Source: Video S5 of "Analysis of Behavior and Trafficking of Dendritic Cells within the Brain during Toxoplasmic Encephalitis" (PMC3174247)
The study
The authors use two-photon imaging, reporter mice and cell transfers to examine CD11c+ cells (dendritic cells and microglia) in mouse brain during chronic Toxoplasma gondii infection.

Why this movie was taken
It is part of testing a dendritic cell transfer method. A CD11c-YFP mouse received OT1-GFP T cells (specific for ovalbumin) and was infected with ovalbumin-secreting Pru parasites 3 weeks earlier. Splenic dendritic cells labelled with TRITC were injected intravenously, and a live brain slice was imaged 24 h later at 37 °C. Yellow: the host's own CD11c-YFP cells; green: OT1-GFP T cells; red: TRITC-labelled transferred cells. Single panel. The caption calls it a maximum-projection time-lapse; the printed clock runs from 12:08:29.7 to about 12:10:46.4 (about 137 s over 31 frames, about 4.6 s apart). This is faster than the 25-30 s interval in the methods, and the view differs greatly between first and last frames, so a change of depth cannot be excluded. No scale bar.

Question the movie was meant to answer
Are transferred cells seen in this tissue, and how do the position, shape and movement of the three labelled populations compare?

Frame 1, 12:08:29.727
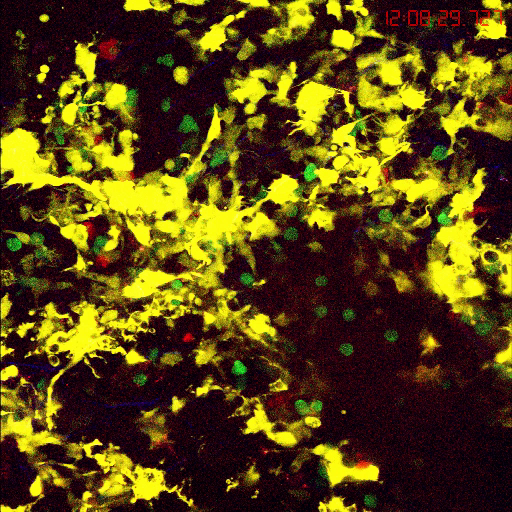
This brain slice is three weeks into infection with *Toxoplasma*, which persists mainly in neurons and is held in check by T cells and the IFN-γ they make. Healthy brain parenchyma holds few CD11c+ cells; from other work, chronic infection brings in dendritic cells and induces CD11c on microglia, so the YFP reporter alone cannot separate the two. OT1 T cells recognise an ovalbumin peptide on MHC class I, so cells presenting antigen from these parasites could engage them. The experiment asks whether splenic dendritic cells, injected into the blood a day earlier, appear in this tissue and behave like the resident population.

The tissue is already heavily inflamed. Host CD11c-YFP cells form crowded, overlapping clusters, some with long branching processes and others compact or elongated, which suggests a mix of cell types or activation states; a few already carry hollow YFP rings, perhaps vacuoles or blebs. OT1-GFP cells are mostly small and rounded, a few angular; many lie against CD11c-YFP cells, while others are scattered through a region nearly empty of them. One view does not show how deep each cell lies, so such apposition does not prove contact. TRITC signal is sparse, in compact bodies close to host cells. These are probably transferred cells, though host phagocytes holding labelled debris could look similar, and vessels are not marked to show whether they have left the blood.

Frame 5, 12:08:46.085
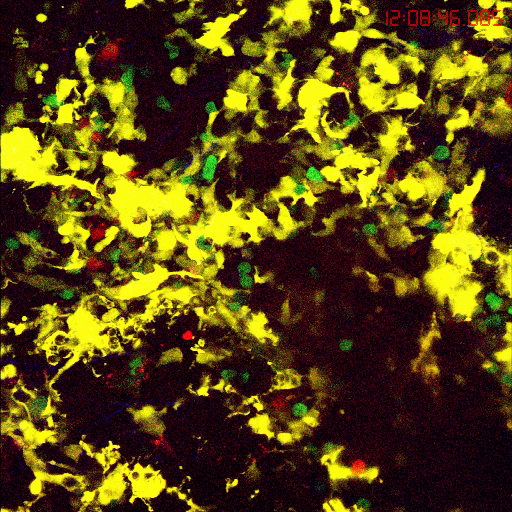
The three populations appear to be packed through the depth of this tissue, and most of the change over these 16 seconds is probably a view into neighbouring layers rather than cell behaviour. T cells in infected brain crawl a few micrometres at most in this time, and branched host cells remodel over minutes. Here, several OT1-GFP cells in the CD11c-poor region fade where they sit while others emerge elsewhere, and host cell bodies give way to new outlines across the whole field. Thin fibres, probably collagen seen by its second-harmonic signal, are also replaced by others, which cell movement would not explain.

One OT1-GFP cell beside a slender CD11c-YFP process goes from a blurred oval to a bright rod and shifts about half its own diameter along that process; it could be elongating to crawl, or simply coming into focus. Some host cells now show curved bodies around dark spaces, perhaps vacuoles or unlabelled neighbours. Several compact TRITC-bearing bodies hold position, one against a host cell, but that does not yet show they are stationary.

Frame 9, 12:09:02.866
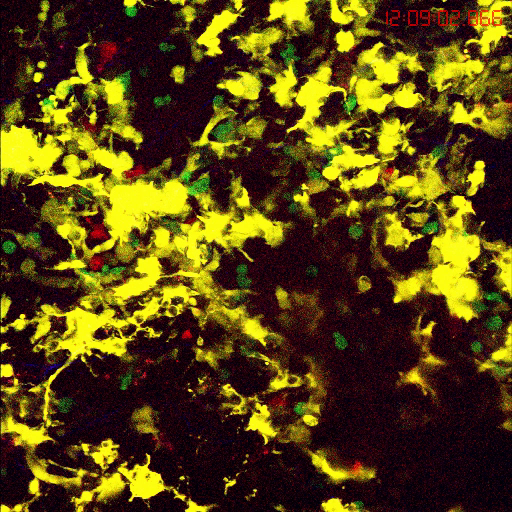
The frames still read as neighbouring depths of one crowded infiltrate, with host cells and T cells interleaved. In the CD11c-poor region, a thin, faint CD11c-YFP cell resolves into a body with several branches within 17 seconds; microglial and dendritic cell processes usually extend only a few micrometres per minute, so the arbor was probably already there. The shape suits microglia, but the reporter cannot confirm it. The curved host bodies I linked to vacuoles lose their outlines within seconds, so they were more likely cross-sections of folded or overlapping cells.

The rod-shaped OT1-GFP cell broadens and shifts about one cell width toward the large host cluster. That would be fast for a T cell in brain, so crawling and a tilted cell sliced deeper both remain possible. Another comes into view in the fork of a host process, where it could sample antigen, though contact is unproven. A T-cell pair and two TRITC bodies stay put, which shows only that they span these depths.

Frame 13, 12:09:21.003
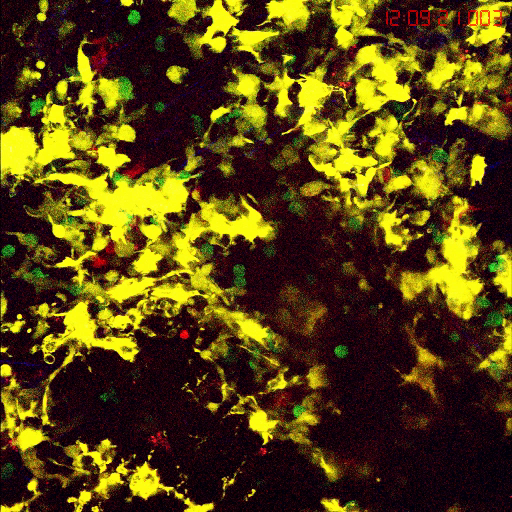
The T cells and host cells still read as a dense infiltrate seen layer by layer, and one OT1-GFP cell makes this case well. Nestled under the large host cluster, it emerges, reaches full size and is gone within about 15 seconds. To leave the view on its own it would have to move a cell diameter in depth at several times the roughly 5-10 µm/min reported for T cells in brain, so the focus probably passed through it.

The OT1-GFP cell I considered crawling reaches this cluster's edge, thins and disappears, leaving beside it a smaller OT1-GFP profile that had sat there all along. A tilted cell leaving the focal plane would do this, but so would a cell that slipped beneath the host cells. The one in the host-process fork narrows to a strip along that process, consistent with close packing but not proof of antigen recognition.

The elongated TRITC body beside the cluster persists with little change. OT1-GFP signal comes up against it within about 10 seconds and stays there. Other TRITC bodies fade or reshape. None shows clear dendrites or displacement, so identity and motility remain open.

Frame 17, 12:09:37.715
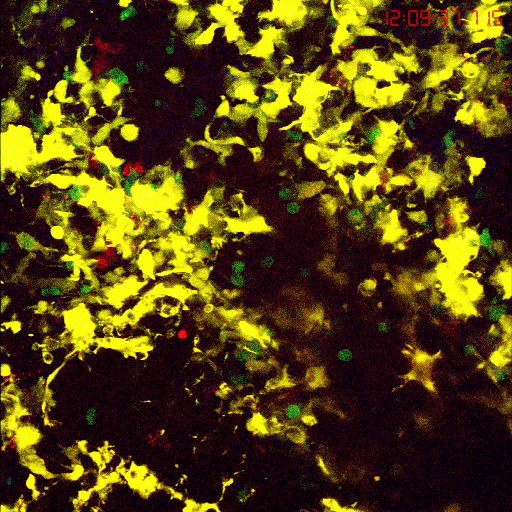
The infiltrate still reads as successive layers, but one niche persists through them: OT1-GFP cells sit directly beneath the TRITC body at the edge of the large host cluster. Its elongated profile becomes two-lobed, which could be one cell changing shape, two adjoining cells or a deeper section. OT1-GFP signal stays beside it in every view, perhaps from more than one cell. This would suit local antigen presentation, but a transferred cell carries parasite antigen only if it has acquired some, and contact is unproven.

Elsewhere, another TRITC body emerges beside the cluster and fades within about 15 seconds, and an OT1-GFP cell on its opposite flank brightens then dims, both too fast for ordinary crawling. The isolated, microglia-like CD11c-YFP cell sharpens into a compact star, more likely its soma entering focus than processes retracting. Small YFP rings beneath an elongated host cell, like those seen along host cells since the opening, persist, and may be vacuoles or blebs of stressed cells.

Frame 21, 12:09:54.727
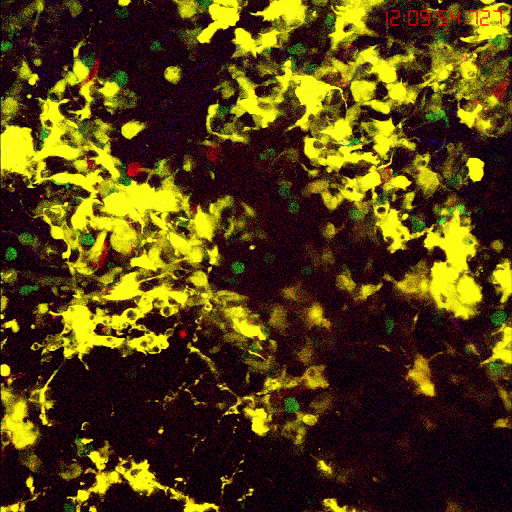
The infiltrate still reads as neighbouring layers, but the TRITC-bearing cells now show a wider range of shapes. One inside the large host cluster goes from a compact body to a slender rod along a CD11c-YFP process, over about 13 seconds. This could be a cell elongating or its long axis coming into focus, and its alignment suggests shared tissue tracks or a vessel wall, neither of which is labelled. Another emerges at the tip of a thin host process, then blurs, so that touch may be only passing overlap.

The two-lobed TRITC body rounds into one, favouring a single cell over two. OT1-GFP signal remains beneath it and spreads onto its flank, and from the other side a thin CD11c-YFP process now reaches it. A host cell may be sampling it, though overlap in depth could look the same. One of the paired T cells fades while its partner stays, as expected if they lie at different depths.

More YFP rings line the elongated host cell. Their dark centres exclude cytosolic YFP, favouring vacuoles over ordinary cytoplasm-filled blebs. Nearby, more of the fine beaded processes come into view, possibly from stressed cells.

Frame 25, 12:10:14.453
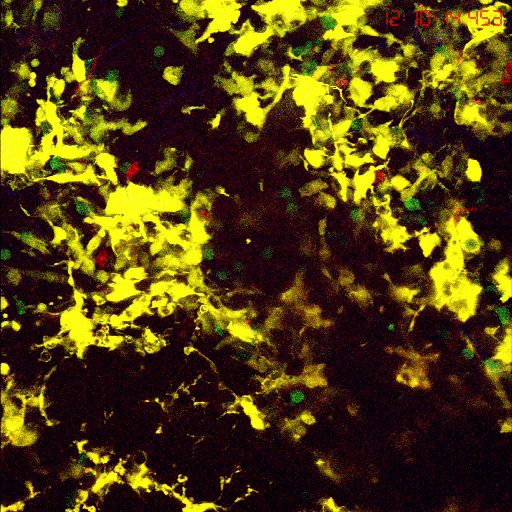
Most change still comes from successive layers, and the TRITC-bearing cell beside the host process inside the large cluster supports this. Its slender rod broadens within 5 seconds and then becomes compact, while its position barely moves. Such a rapid return argues against the active elongation I considered, though shape change in place is not excluded. An isolated OT1-GFP cell brightens, then shrinks to a dot in about 10 seconds, as expected near the top or bottom of a rounded cell.

One OT1-GFP cell near the branched host processes is the best candidate yet for real crawling. It keeps its size and drifts steadily, by more than half its diameter in 20 seconds, past host cells that mostly hold position. That would be brisk for brain tissue, so a tilted cell remains possible.

In the dense host cluster opposite, a CD11c-YFP rim now surrounds OT1-GFP signal smaller than a whole T cell, perhaps from tight wrapping, engulfment or overlap. The TRITC body at the large cluster's edge keeps a T-cell neighbour, but the signal beneath it is gone and a rounded OT1-GFP cell now lies on its flank, opposite the host process that overlies it. This could be one T cell sliding around it or two cells at different depths.

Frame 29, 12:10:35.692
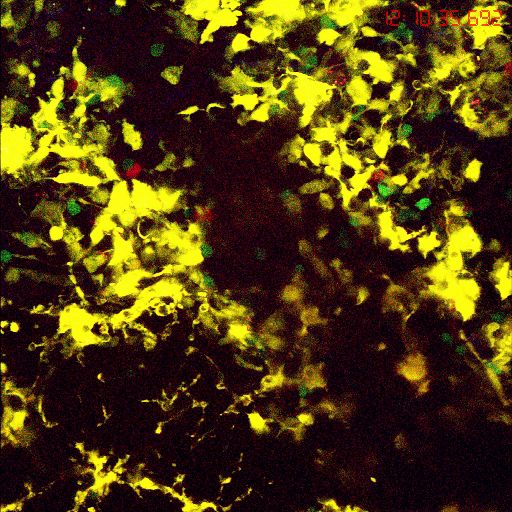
The infiltrate remains crowded and layered, but a second OT1-GFP cell, beside the large host cluster, now looks as if it crawls. It shifts steadily toward the cluster by about one diameter in 21 seconds, while the T cell just above stays put, so local tissue drift is unlikely. Roughly 20 µm/min for a typical-sized T cell, this is about three times the mean for CD8 T cells in infected brain but within their range (PMC10556561). Because the cell also grows from a faint trace as it shifts, an obliquely sliced cell remains possible.

My earlier crawling candidate near the branched host processes moves on by about half a diameter at nearly full size for 10 seconds, then stops, shrinks and fades in place. It could have crawled and then left the focal layer; a tilted cell is not excluded. The OT1-GFP signal inside a CD11c-YFP rim also vanishes. If the depth is changing, a wrapped, engulfed or merely overlapping cell would all do so, and the three remain open.

The TRITC-bearing cell within the cluster dwindles to a trace, whereas one at the cluster's tip stays compact with a T cell beside it. An isolated branched CD11c-YFP cell becomes a rounded body, probably its soma in section. Rings persist along host processes, still suggesting vacuolation or stress.

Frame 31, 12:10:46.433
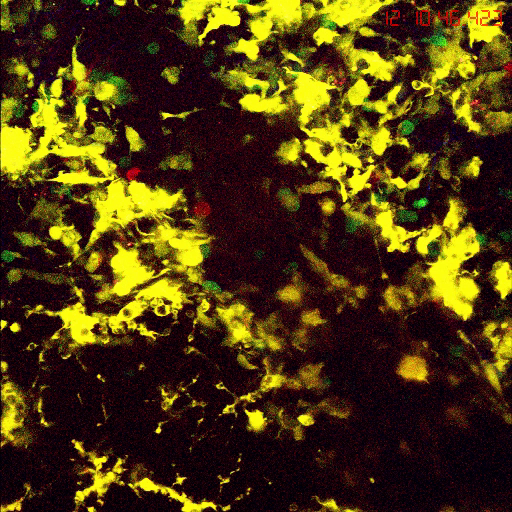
The TRITC-bearing population ends as it began, sparse and lodged among host CD11c-YFP cells, and these last 11 seconds add little sign of movement. One TRITC-bearing cell at the edge of the large cluster resolves from a blurred patch into a compact round body without visible dendrites. The one at the cluster's tip keeps its place while the T cell beside it pulls slightly clear, so any contact is not shown to last. In the opposite cluster, another dwindles as its OT1-GFP neighbour fades, so the two probably lie at similar depths, which allows contact but does not prove it. Elsewhere, TRITC persists as grains within a faint cell outline, perhaps label in vesicles of a transferred cell or debris taken up by a host phagocyte.

The T cell I considered crawling toward the large cluster makes no further progress; it slips back about half a diameter and enlarges, which suits an obliquely sliced cell at least as well as a pause.

Transferred label has clearly reached this tissue, in compact forms unlike the branched host cells. Whether these are living dendritic cells beyond the vessels, and how fast they move, cannot be settled from shifting layers.

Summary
Three weeks into *Toxoplasma* infection, this brain tissue holds a dense infiltrate. From other work, T cells making IFN-γ restrain the parasite, while dendritic cells and activated microglia can present antigen. Here, CD11c-YFP cells form large clusters with compact, elongated and branched members from 12:08:29. OT1-GFP cells, mostly rounded, lie among them and across a CD11c-poor region. TRITC bodies are few, close to or inside host clusters.

From 12:08:46, cell bodies appear and vanish within seconds across the field, second-harmonic fibres are replaced, and the tissue dims steadily to the end. Together these suggest that the view moves through depth. One branched CD11c-YFP cell illustrates this: thin arms at 12:09:02, a compact star at 12:09:37, a rounded body by 12:10:46. A TRITC body at a cluster edge keeps OT1-GFP signal beside it from about 12:09:12, beneath it at 12:09:37 and on its flank by 12:10:14, and a CD11c-YFP process reaches it around 12:09:54. One OT1-GFP cell moves about one and a half diameters between 12:09:46 and 12:10:25 at nearly constant size past a stationary host cell. It is the best candidate for crawling, though a tilted cell is not excluded.

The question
Partly answered. TRITC-labelled material is in this slice, most clearly as compact bodies at 12:09:02, 12:09:37 and 12:10:46. That supports transferred cells reaching brain tissue, but host uptake of label and retention in vessels are not excluded. Position is reasonably clear: in five sampled frames no TRITC body lay more than about two T-cell diameters from host CD11c-YFP cells, although about a fifth of the open area does; most OT1-GFP cells were equally close, with a few in the CD11c-poor region. Shape is partly answered: TRITC bodies are mainly compact, OT1-GFP cells mostly small and rounded, host cells more varied and often branched; single sections can hide processes. Movement is not settled, because depth change mimics both migration and stillness. Still, over about 45 seconds the TRITC pattern keeps its layout better than the OT1-GFP pattern (correlation 0.51 against 0.19), and in Video S4 TRITC also changes less between frames than OT1-GFP. This hints that transferred cells are the less mobile, unless they simply extend further in depth.

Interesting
CD11c-YFP rings with dark centres are present along host cells at 12:08:29, line an elongated one clearly by 12:09:37 and remain at 12:10:46, with beaded YFP fragments nearby. They could be vacuoles, engulfed cells or parasite-containing compartments, or slicing damage. I am confident of the rings, not the cause. Fluorescent parasites, lysosomal and death dyes, and perfusion-fixed brain would separate these.

Scattered OT1-GFP cells occupy a region almost free of CD11c-YFP at 12:08:29. They might be searching parenchyma, or be held in a perivascular or fluid space. Confidence in the distribution is moderate and in its meaning low. Labelling vessels, basement membrane, astrocytes and parasites would test it.

TRITC grains appear away from large bodies at 12:09:02. They could be vesicles in transferred cells, debris passed to host phagocytes, which could also hand over antigen, or autofluorescent granules. Confidence is low. Transferring genetically labelled dendritic cells, with killed TRITC-labelled cells and an untransferred slice as controls, would distinguish survival from dye transfer.

